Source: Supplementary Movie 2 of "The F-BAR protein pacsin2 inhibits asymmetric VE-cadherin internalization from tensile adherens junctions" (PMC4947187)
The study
The authors use cultured human umbilical vein endothelial cells (HUVECs) to ask where pacsin2, a protein that binds curved membranes, is found relative to VE-cadherin-based cell-cell junctions, and what it does there. They use fixed staining, live imaging, bleaching and knockdown.

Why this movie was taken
It is part of a test of whether changing actomyosin tension across the whole monolayer affects pacsin2 at junctions. Thrombin is used to raise cytoskeletal tension on junctions and is added within the first minute; a "+ Thrombin" label is printed in the right panel after addition. HUVECs express pacsin2-GFP and α-catenin-mCherry, the latter a marker of adherens junctions. Three panels, left to right: pacsin2-GFP (grey), α-catenin-mCherry (grey), merge (pacsin2 green, α-catenin red). Widefield, 63x oil objective, one frame every 30 s for about 40 min; clock in min:s at top left. No scale bar given.

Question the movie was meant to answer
After thrombin, do the cell-cell junctions change, and does the distribution of pacsin2 relative to them change, and if so when and where?

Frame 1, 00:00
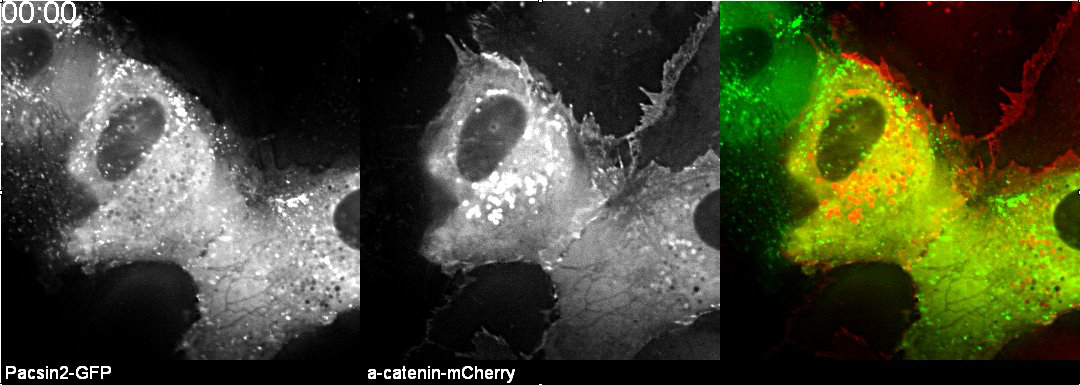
Endothelial cells hold the vessel barrier together through adherens junctions, where VE-cadherin binds its partner on the neighbouring cell and α-catenin couples the complex to actin. Myosin pulling on these links can keep a junction taut or remodel it. Thrombin typically acts through PAR1 and RhoA to raise contractility, so the test is whether that added pull changes the junctions and draws pacsin2, an F-BAR protein that binds curved membrane, toward them.

Before thrombin, the monolayer is joined but its junctions are not uniformly smooth. α-Catenin marks thin borders between some cells and jagged, finger-like contacts along the upper neighbour, suggesting that parts of the junction are already being pulled or remodelled. Two touching cells express both proteins strongly, while other neighbours carry mostly one or little of either, so each border reports unevenly on its two sides.

Pacsin2 is largely cytosolic, with many puncta that are probably membrane-bound, and it traces no continuous junctional line. One dense patch sits in the lower-right cell, set well back from that cell's jagged α-catenin margin, so it is more likely a cluster of vesicles than junctional recruitment. The large α-catenin bodies beside the nucleus lie away from junctions and may be overexpressed protein or endolysosomes.

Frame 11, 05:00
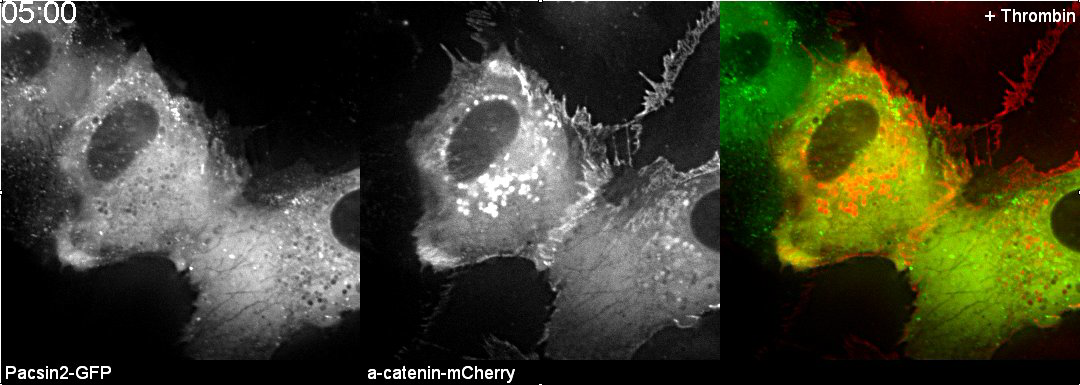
Thrombin is remodelling the adherens junctions within minutes, as expected if RhoA-driven myosin is pulling on them through α-catenin. Between about 01:30 and 02:30, α-catenin along the border between the two co-expressing cells changes from a faint, broken line to a broader, brighter band of short bars set across the border. This suggests that actin bundles now pull at steep angles to the junction. The contact with the upper neighbour also looks more finger-like, yet the cells remain attached, with no clear gap opening.

Pacsin2 does not form a matching band. Its bright puncta instead thin out gradually, by about a quarter by 05:00 and most clearly in the left neighbour, perhaps as pacsin2 leaves membranes. The cell body blurs only briefly around 01:30–02:00, so focus alone is unlikely to explain this. Faint pacsin2 loops and streaks do appear beside the fingered contact from 02:30, a possible early sign of local recruitment. Both proteins brighten at the cell's lower-left corner, which may just reflect thicker, bunched cytoplasm. The dense pacsin2 patch in the lower-right cell loosens into separate puncta at the same site, still behind the margin, as expected of vesicles rather than junctional protein.

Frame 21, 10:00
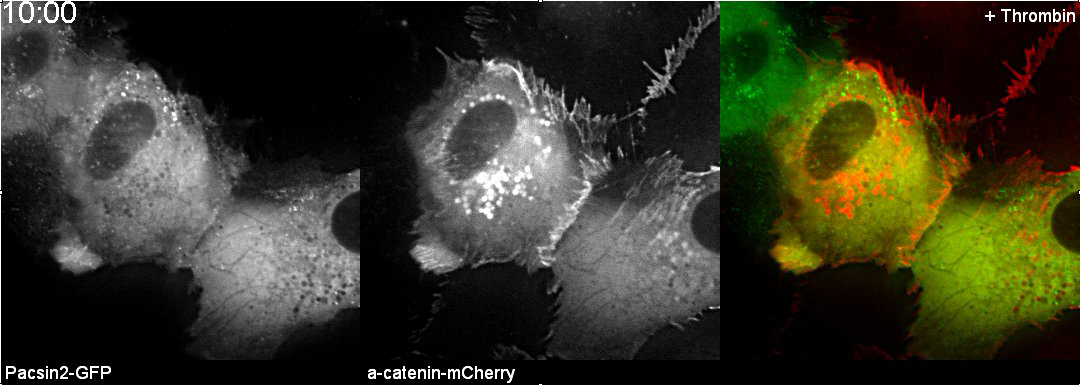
Thrombin-driven contraction is now reshaping whole cells. The left cell becomes more compact, probably as RhoA-driven myosin shortens its cortex. α-Catenin at the border between the co-expressing cells goes from a loose band of cross-set bars to a narrower, jagged edge along the left cell. From about 07:30 a thin dark seam in pacsin2 separates the two cytoplasms. It could be an early gap or just thinned cell margins, since α-catenin still bridges it. The fingers toward the upper neighbour stay attached, and α-catenin streaks in the right cell lengthen into parallel oblique lines, probably following actin bundles under load. Beneath the upper neighbours' junction, the spaces between thin α-catenin strands begin to darken below the neighbours' haze by 10:00, perhaps the first sign of a gap at this multicellular corner.

Pacsin2 still lags behind this remodelling. At most it forms a few faint dots along the seam, while its brightest puncta stay around the nucleus, and the loops by the fingered contact do not build up. The lower-left corner has pinched into a lobe rich in both proteins, which supports bunched cytoplasm rather than junctional recruitment.

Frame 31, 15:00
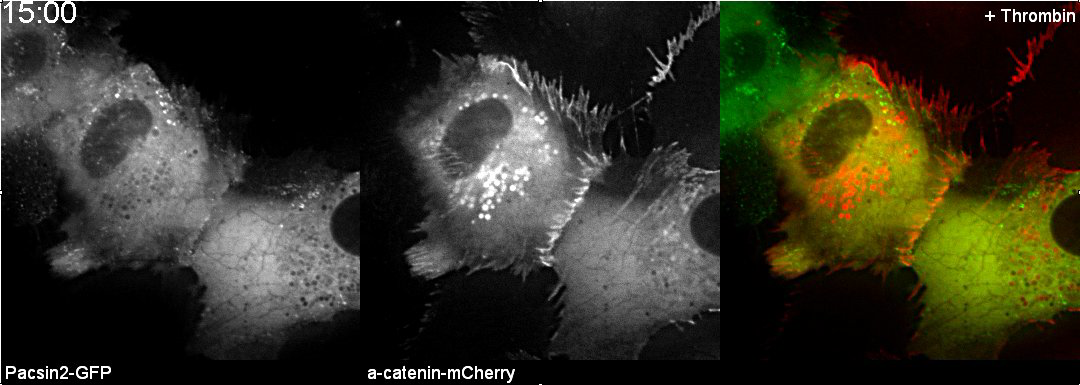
Thrombin-driven contraction now opens small gaps at a corner where several endothelial cells meet, while the co-expressing cells stay attached. Beneath the upper neighbours' junction, rounded areas take shape by about 12:30, and by 15:00 α-catenin in the darkest of them has dropped to roughly a fifth of the neighbours' haze. Thin α-catenin strands cross them, probably stretched adhesive tethers. At the lower left, the pacsin2-expressing left neighbour starts to draw back beside the left cell's corner, leaving a pacsin2-poor notch that may be a gap or may be covered by an unlabelled cell. Corners probably fail first because pulls from several cells converge there.

α-Catenin along the co-expressing cells' border resolves into separate short bars, while its fingers at the upper neighbour become straighter and more parallel. Both fit junctions anchored to actin bundles under sustained, steeply angled pull. The left cell's corner lobe dims and flattens into a spiky margin, so its pacsin2 signal was probably bunched cytoplasm.

Pacsin2 puncta become somewhat clearer in the right cell, beside the inner ends of the long α-catenin streaks but behind the cell's margin, so vesicles are likelier than recruitment, and no junctional band forms. The perinuclear α-catenin bodies look mostly filled, and many coincide with dark holes in pacsin2, as expected of bodies that exclude cytosolic protein.

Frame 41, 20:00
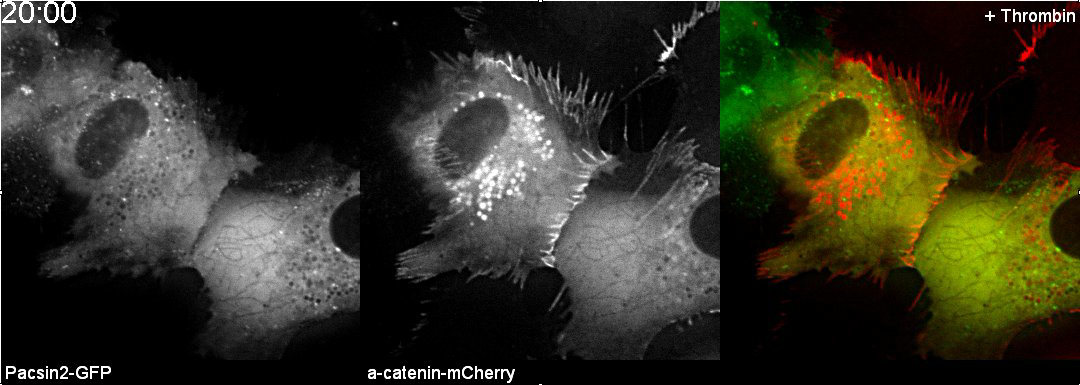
Sustained thrombin-driven pull is widening the gap where the upper neighbours meet, while the borders between corners hold. Its rounded areas enlarge severalfold and darken to a small fraction of the cells' faint α-catenin haze, and two thin α-catenin strands still cross them as stretched tethers. The adjoining part of the upper neighbours' junction shortens into a bright, compact knot by 20:00. A second rounded notch deepens at the lower end of the co-expressing cells' border. The left neighbour also draws further back from the left cell's corner.

Along the co-expressing cells' border, α-catenin bars remain separate and steeply angled, fitting continued anchorage to actin. The left cell's lower-left margin extends outward as a thin, ribbed sheet tipped with α-catenin bars. It may be respreading, or a neighbour may be pulling on those adhesions.

Pacsin2 still builds no junctional band, and its puncta behind the right cell's upper margin fade. A small pacsin2 cluster appears at the seam's upper end by about 19:00–20:00, too weak yet to call recruitment.

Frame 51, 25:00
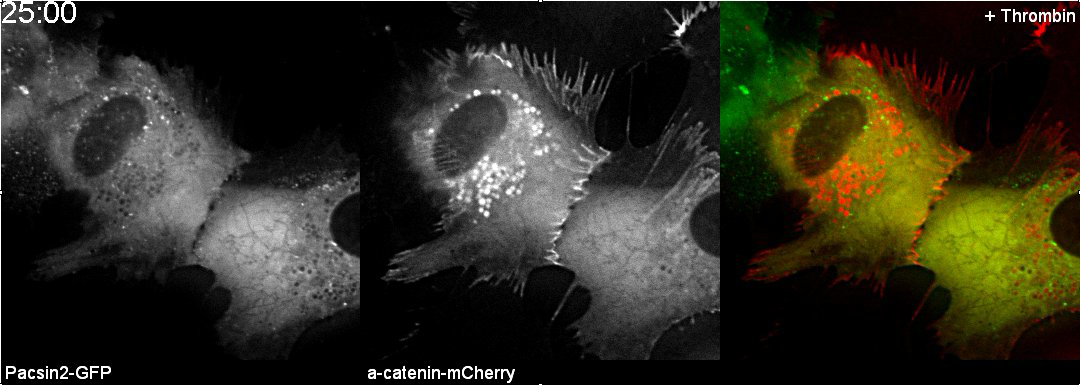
Gaps at the multicellular corners are widening under sustained pull, and their tethers begin to fail. Of the two α-catenin strands crossing the space beneath the upper neighbours, the weaker fades and parts around 22:00–22:30, while the stronger becomes straight and taut, as expected of an adhesive tether under load. The bright knot draws away from the gap and splays into short spikes. From about 22:30 the notch below the co-expressing cells divides into two rounded openings with an α-catenin strand between them, probably another surviving adhesion.

Small dark pockets also appear along the co-expressing cells' seam in pacsin2, while α-catenin bars still cross it. They could be tiny gaps between anchored points or locally thinned margins. The left cell's lower-left sheet narrows into a pointed process: its tip, still carrying α-catenin bars, keeps moving outward while its sides retract.

Pacsin2 still forms no junctional band. A bright spot at the upper corner around 24:00 is brief, and scattered puncta near the seam's lower end do not accumulate. The cluster at the seam's upper end persists and resolves into dots and a small ring by 24:30–25:00, so it is a possible local recruitment site.

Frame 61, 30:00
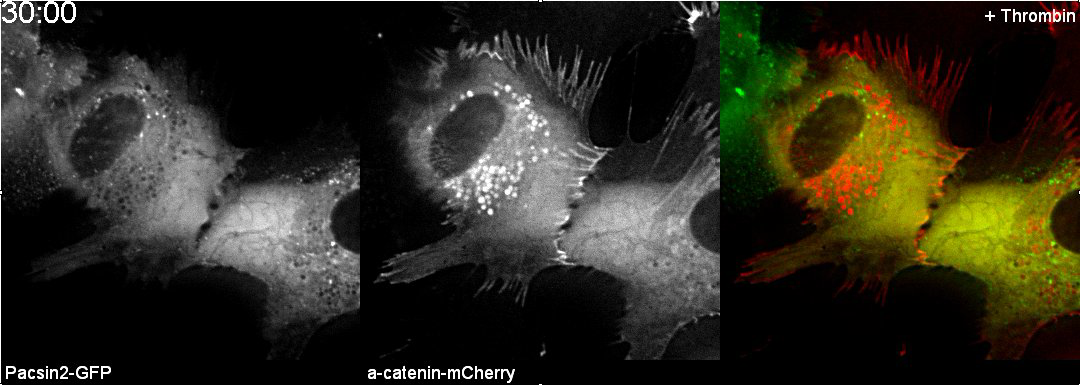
The lower corner adhesion fails abruptly: between 26:00 and 26:30 the α-catenin strand separating the two openings breaks, along with the thin cytoplasmic partition beside it. The openings merge, a short α-catenin remnant is left behind on the far side, and the margins recoil quickly until about 27:30, then slow. This supports my reading of a loaded tether. In contrast, one α-catenin strand still spans the gap beneath the upper neighbours, whose fingered contact also holds. From about 27:30 a new slit opens between long α-catenin streaks where the right cell meets its upper-right neighbour, so this two-cell border now parts as well, along the line of pull.

Along the co-expressing cells' border, the dark pockets deepen and enlarge between persistent α-catenin bars. Growing this way, they look more like real gaps between surviving anchors than thinned margins, though cytosolic pacsin2 alone cannot prove an opening.

Pacsin2 puncta cluster at the seam's lower end, clearest from 26:00 to 28:00, and the small pacsin2-outlined loops at its upper end persist. Both lie where membrane is probably being pulled into curves, so this is the best hint yet of local recruitment, but it remains patchy and weak.

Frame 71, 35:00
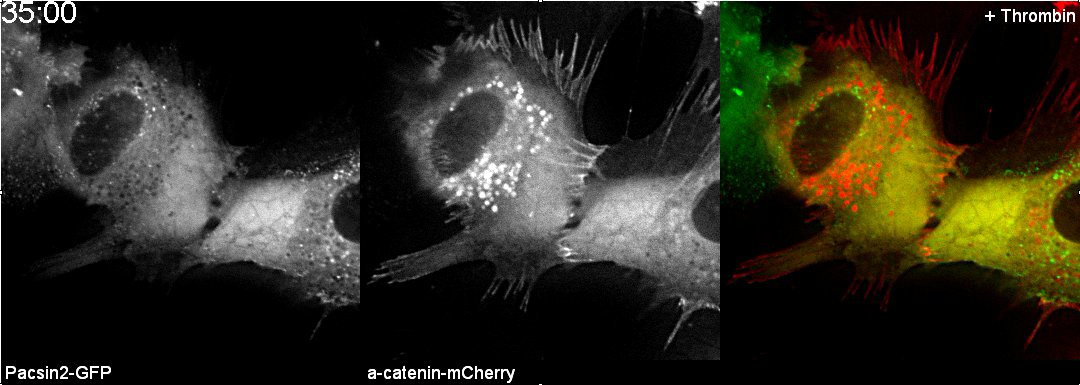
The right co-expressing cell is now losing its lower attachment: its tail thins from about 32:30 to 34:00, then recoils sharply by 35:00, leaving a taut α-catenin-positive strand, probably a retraction fibre or the last adhesion to the neighbour below. A slow thinning followed by quick recoil fits contraction overcoming a few remaining anchors.

Along the shared border, small pockets grow into fewer, larger openings. In the largest, pacsin2 falls to about a tenth of the neighbouring cytosol and α-catenin haze to about a fifth, strengthening my reading of real gaps. α-Catenin weakens beside the largest opening but persists in the knotted lower anchor and the bars above, so the junction opens piecemeal. The slit between the right cell and its upper-right neighbour also lengthens between α-catenin streaks, roughly doubling in area. The single strand across the upper gap thins until its middle is barely detectable by 35:00.

Pacsin2 puncta become clearer in the right cell behind its thin upper margin, and some gather at the base of the recoiling tail by 35:00, perhaps on membrane folded by retraction. Perinuclear puncta also sharpen, so focus may contribute. The faint loops at the seam's upper end persist, but pacsin2 does not accumulate around the growing openings.

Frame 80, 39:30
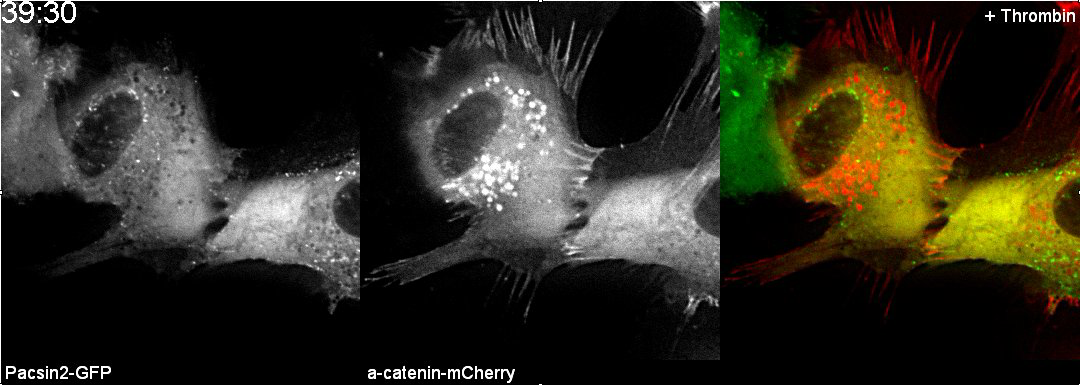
Contraction is now breaking the last upper tether, while the surviving adherens junctions keep holding. The thinned α-catenin strand across the upper gap gives way: its bright tip starts to slip by 35:30, falls fastest around 36:00–36:30, and is a small dot at the rim by 37:00, leaving a smooth, arched edge, as expected of a cortex under tension. The right cell's lower strand likewise draws up into a compact, spiky α-catenin knot.

Along the co-expressing cells' border, the openings lengthen between α-catenin bars that still bridge the cells, so junction loss remains incomplete and local. The slit at the right cell's upper-right border keeps growing between its α-catenin streaks. Above the left cell's nucleus, the left neighbour's lobe draws back and leaves a pacsin2-poor window crossed by thin strands; α-catenin haze persists there, so thin overlapping margin is likelier than an open gap.

Pacsin2 puncta fade in the left neighbour as its cytosol evens out and brightens, though thickness or focus could contribute. Puncta persist behind the right cell's upper margin, but none build up around the openings. Here, thrombin clearly remodels junctions, whereas pacsin2 recruitment stays weak and patchy; bright cytosolic pacsin2 could hide a modest pool.

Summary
Endothelial adherens junctions couple neighbouring cells' actin through α-catenin, so raised myosin tension can either reorganise or break them. At 00:00 the monolayer was joined, with some contacts already jagged. Within about 2 min of thrombin, α-catenin between the two co-expressing cells gathered into short bars set across the border, probably anchoring actin bundles under pull. By 10:00–15:00 the left cell had become more compact, while the bars and the fingers at the upper neighbour straightened yet held.

Gaps opened first where several cells meet: the corner beneath the upper neighbours darkened from about 10:00, was rounded by 12:30–15:00, and widened to the end. The left neighbour also drew back from the left cell's corner from about 12:30. Tethers then failed one by one: one upper strand around 22:00–22:30, the lower strand at 26:00–26:30, the right cell's tail at 34:00–35:00, and the last upper strand at about 35:30–36:30. From about 22:30 pockets grew between bars on the shared border, becoming openings that α-catenin still bridged at 39:30; a slit also opened at the right cell's upper-right border from about 27:30. Pacsin2 stayed largely cytosolic, with mobile or transient puncta. No clear recovery was seen.

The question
The movie answers this partly. Junctions clearly change: smoother or broken α-catenin lines become steeply angled bars by 02:30, with gaps at a corner by 15:00 and along the shared border by 30:00. Pacsin2 shows only weak, local hints of recruitment: loops beside the fingered contact from 02:30, puncta at the seam's lower end (26:00–28:00), and a small cluster with rings at its upper end, present by 20:00–25:00 and persisting. I saw no sustained pacsin2 band on the bars. Until about 25:00 pacsin2 stood out there by only a few per cent, no more than a membrane-binding mutant did in the study's control movie and less than pacsin2 did at moving junctions in another; the later rise comes as gaps open beside the bars, which raises contrast by itself. Other work places pacsin2 at the rear of asymmetric, tensile junctions (PMC8110786), so a small pool there is plausible. Bright cytosolic pacsin2, uneven expression and widefield blur could hide it, so absence is not shown. Without an untreated control, thrombin's causal role is inferred from timing.

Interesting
Multicellular corners opened before two-cell borders. Pulls may converge there, or corners may have weaker adhesion. I am fairly sure of the order here but not of the cause, from one field. Laser cutting, tension sensors and tricellular-junction markers across many fields could separate these.

Bright pacsin2 puncta thinned by about a quarter within 5 min, before gaps opened, most in the left neighbour; those in the left cell later returned. Pacsin2 may leave endocytic membranes as tension or signalling changes. Confidence is low, although the cell body blurred only briefly. TIRF imaging with a membrane marker, a vehicle control and ROCK or PAR1 inhibition would test it.

The left cell's α-catenin bodies persist throughout, and half to four-fifths of them coincide with dark holes in pacsin2, well above chance and already at 00:00. They could be endolysosomes or aggregates that exclude cytosolic protein. Persistence and exclusion are clear, but identity is uncertain. LAMP1 staining, electron microscopy and endogenous α-catenin labelling would distinguish these.

